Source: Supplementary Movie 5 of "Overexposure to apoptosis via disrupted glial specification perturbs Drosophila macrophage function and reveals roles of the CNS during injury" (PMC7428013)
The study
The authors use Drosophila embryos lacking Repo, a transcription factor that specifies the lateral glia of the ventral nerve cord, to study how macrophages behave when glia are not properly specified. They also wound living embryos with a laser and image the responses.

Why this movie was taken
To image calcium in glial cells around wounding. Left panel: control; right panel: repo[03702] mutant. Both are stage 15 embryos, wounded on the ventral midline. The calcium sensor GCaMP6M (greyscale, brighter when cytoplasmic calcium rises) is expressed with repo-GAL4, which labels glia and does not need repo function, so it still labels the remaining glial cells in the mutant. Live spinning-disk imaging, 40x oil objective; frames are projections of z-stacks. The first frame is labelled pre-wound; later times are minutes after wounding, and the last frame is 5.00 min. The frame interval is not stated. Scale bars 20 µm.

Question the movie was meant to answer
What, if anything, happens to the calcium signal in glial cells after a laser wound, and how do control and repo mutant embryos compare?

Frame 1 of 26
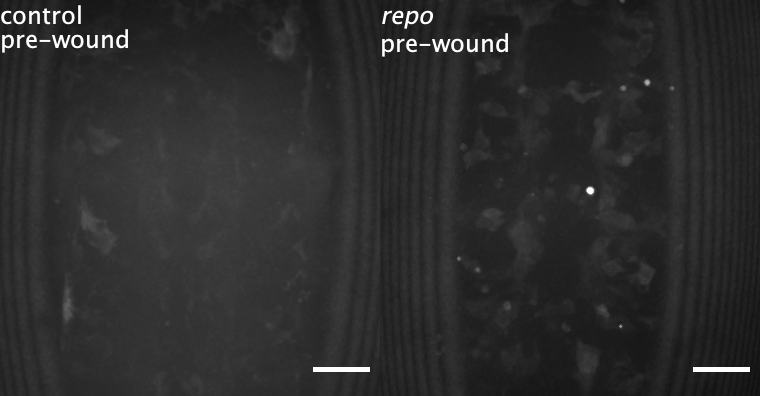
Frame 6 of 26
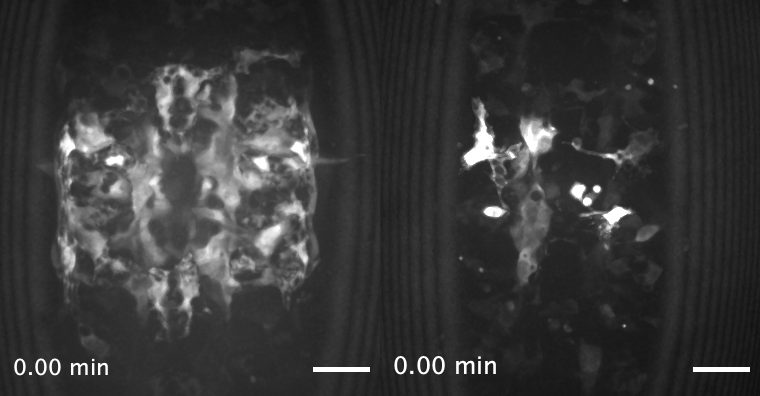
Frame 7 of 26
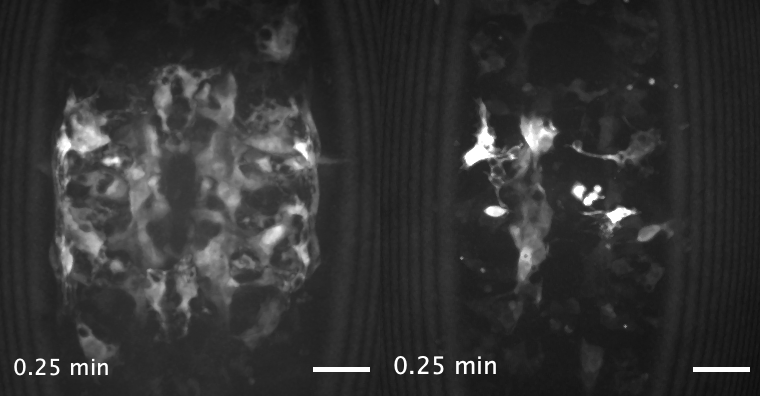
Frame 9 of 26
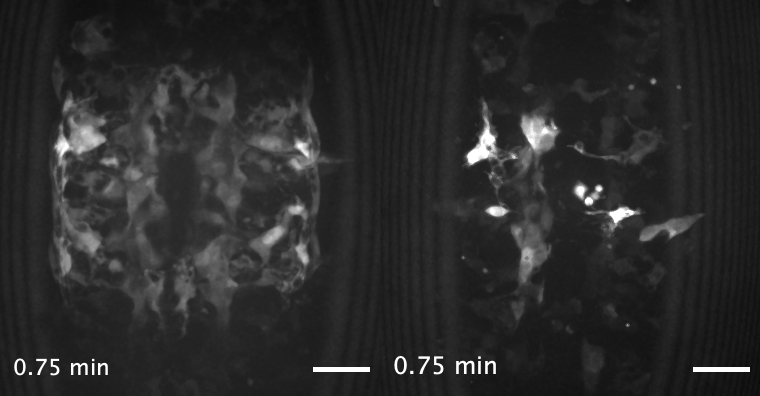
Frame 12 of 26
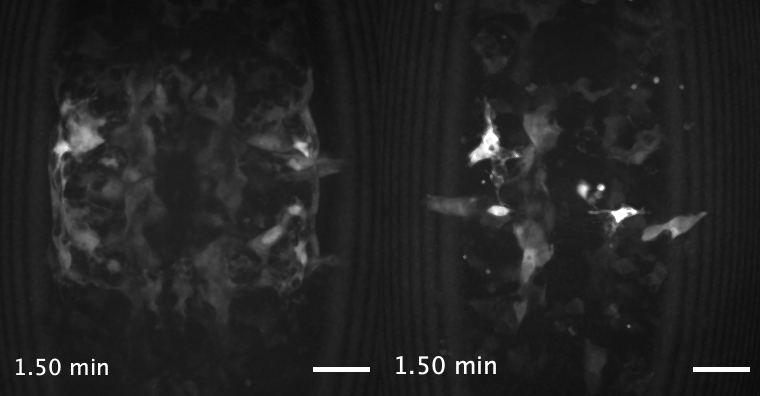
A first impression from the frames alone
The same few far-field glia pulse repeatedly and briefly. Seen: one cell lights at 0.25, 1.75 and 4.25 min. A rounded cell beyond the opposite end is lit before wounding, then at 0.25, 3.50-3.75 and 4.75 min. A third lights at 0.75 and 3.00 min. Each episode lasts about one or two frames and fills the whole cell, while labelled neighbours stay dark. Intervals are irregular. Inference: these glia have intrinsic ER-release cycles, or respond privately to local neurons or to dying cells, rather than being late recruits of the wound wave. At least one was active before wounding. Known: oscillations after epidermal wounds occur inside the flash zone (cited in notes); these cells lie outside the main territory.

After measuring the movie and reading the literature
Three embryo glia pulse calcium outside wound flash
In one wounded fly embryo, three glial cells just outside the area that flashed after the wound each lit up and went dark two or three times in five minutes; one of them was also lit before the wound, but no unwounded embryo was filmed, so whether the wound sets off this pulsing is unknown.

What decides this finding is missing: nobody filmed these glia in an unwounded embryo, and the pre-wound part of the movie is a single image copied five times. So the pulses can be confirmed, but their independence of the wound cannot.

Most glia of the nerve cord flash together after the laser wound and then fade. Five sites beyond that flash also fired, and three of the five fired again. Cell A lights at 0.25, 1.75 and 4.25 min, 36-58 SD above its baseline. Cell B lights at 0.25, 3.50-3.75 and 4.75 min. Cell C, the weakest, lights at 0.75 and ramps up over 2.50-3.00 min. That is eight pulses in three cells of one embryo. The outline recurs each time (r 0.85-0.97), with a rimmed dark hole in each cell, and the image hardly shifts. From 1 min on, a strict detector found only these cells, one at a time; a looser one also lists weaker bumps in and around the lit area. Silent neighbours were not counted.

The first reader proposed private rhythms or local triggers rather than late recruitment by the wound. Five of the eight pulses, from 1.75 min on, support this: they are solitary and come while the wound signal falls. B was lit before wounding, but A, D and E were dark and C was hidden by the label, so 1 of 4. Against the idea, A, B and D fire together at 0.25 min. Four of ten onsets fall in the first two frames (p about 0.01, biased by selection; p about 0.17 for A, B and C alone). All sites also lie just beyond the flash, and one patch lit before wounding never pulsed again. Recruitment of the first pulse, or oscillation set off by injury, stays possible (about 30%). ER release, neurons and dying cells are untested.

No other movie shows glia alone; isolated blobs in the neuronal and all-cell movies cannot be assigned, and the repo panel gives no clear repeat.

The paper measured only the immediate response. Fig. 8e, the same embryo, shows B before wounding and C at 3 min without comment. The nearest known result is larval: barrier glia pulse in synchrony when fed, partly at hatching, and singly without gap junctions. Larval cortex glia and astrocytes show small local events. What remains new is solitary whole-cell pulses in three embryonic glia, a new case of a known kind.

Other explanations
1. Wound-induced oscillation just beyond the flash: about 30%. For: early clustering; all five sites lie about 50-67 um from the estimated wound centre. Against: B lit pre-wound; later pulses solitary after long gaps. The distance is soft: a first estimate of the centre gave 41-79 um, and the field limits larger distances. 2. Response to corpse engulfment or local neurons as the cause: about 10%, untested. For: rimmed hole in A, B and C. Against: holes persist with little change in fitted size, no engulfment seen. 3. Focus, motion or display artefact: under 3%. Single cells rise while the rest of the panel does not. Bleaching and fading haze were not separated, but A's last pulse is its largest. 4. Different or wandering cells: under 3%; outlines recur and the driver is glial. 5. Effect of imaging light or mounting: cannot be excluded without unwounded controls.

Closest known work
Nearest: PMC4139190 (opened): blood-brain barrier glia of larvae pulse calcium without a wound; synchronous when fed, partly coordinated in newly hatched larvae, independently in inx1 mutants, some pulses in starved larvae. Same: recurrent pulses in single fly VNC glia. Left as new: stage 15 embryo, three cells, solitary late pulses, after a wound. PMC6510531 (opened): small, rapid near-membrane cortex-glia oscillations in larvae. PMC5348542 (opened): astrocyte microdomain events. PMC7721441 (opened): larval astrocyte microdomain events, and cites whole-cell transients evoked by octopamine and tyramine. PMC7428013 (opened): the source. Not opened, abstract only: PMC10564127 (isolated spontaneous transients in zebrafish embryonic satellite glia), PMC10006210 (embryonic fly glia engulfing neurons). No report of isolated whole-cell glial pulses in the fly embryo was found, in open titles and abstracts only.

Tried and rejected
Drift or focus shift (rejected). A high frame-1 value for C: text label, discarded. First wound-centre estimate, (239,175), replaced by (205,180); both uncertain. Pre-wound patches as later pulsers: (305,67) never pulses again, (140,108) only decays, (230,97) shows a bump of about 5 units at 3.75 min; not counted. Detector output at f8-9 is mostly the fading wound response and was not used. Growing phagosome in B: ring 5.6-6.3 um, no growth; an earlier automatic hole search found none. Left-right pairing of A with D and C with B (26-34 um from the midline) suggests a repeated cell type but rests on four cells and is not claimed. Checks failed on coding errors and were rerun; a check was refused.

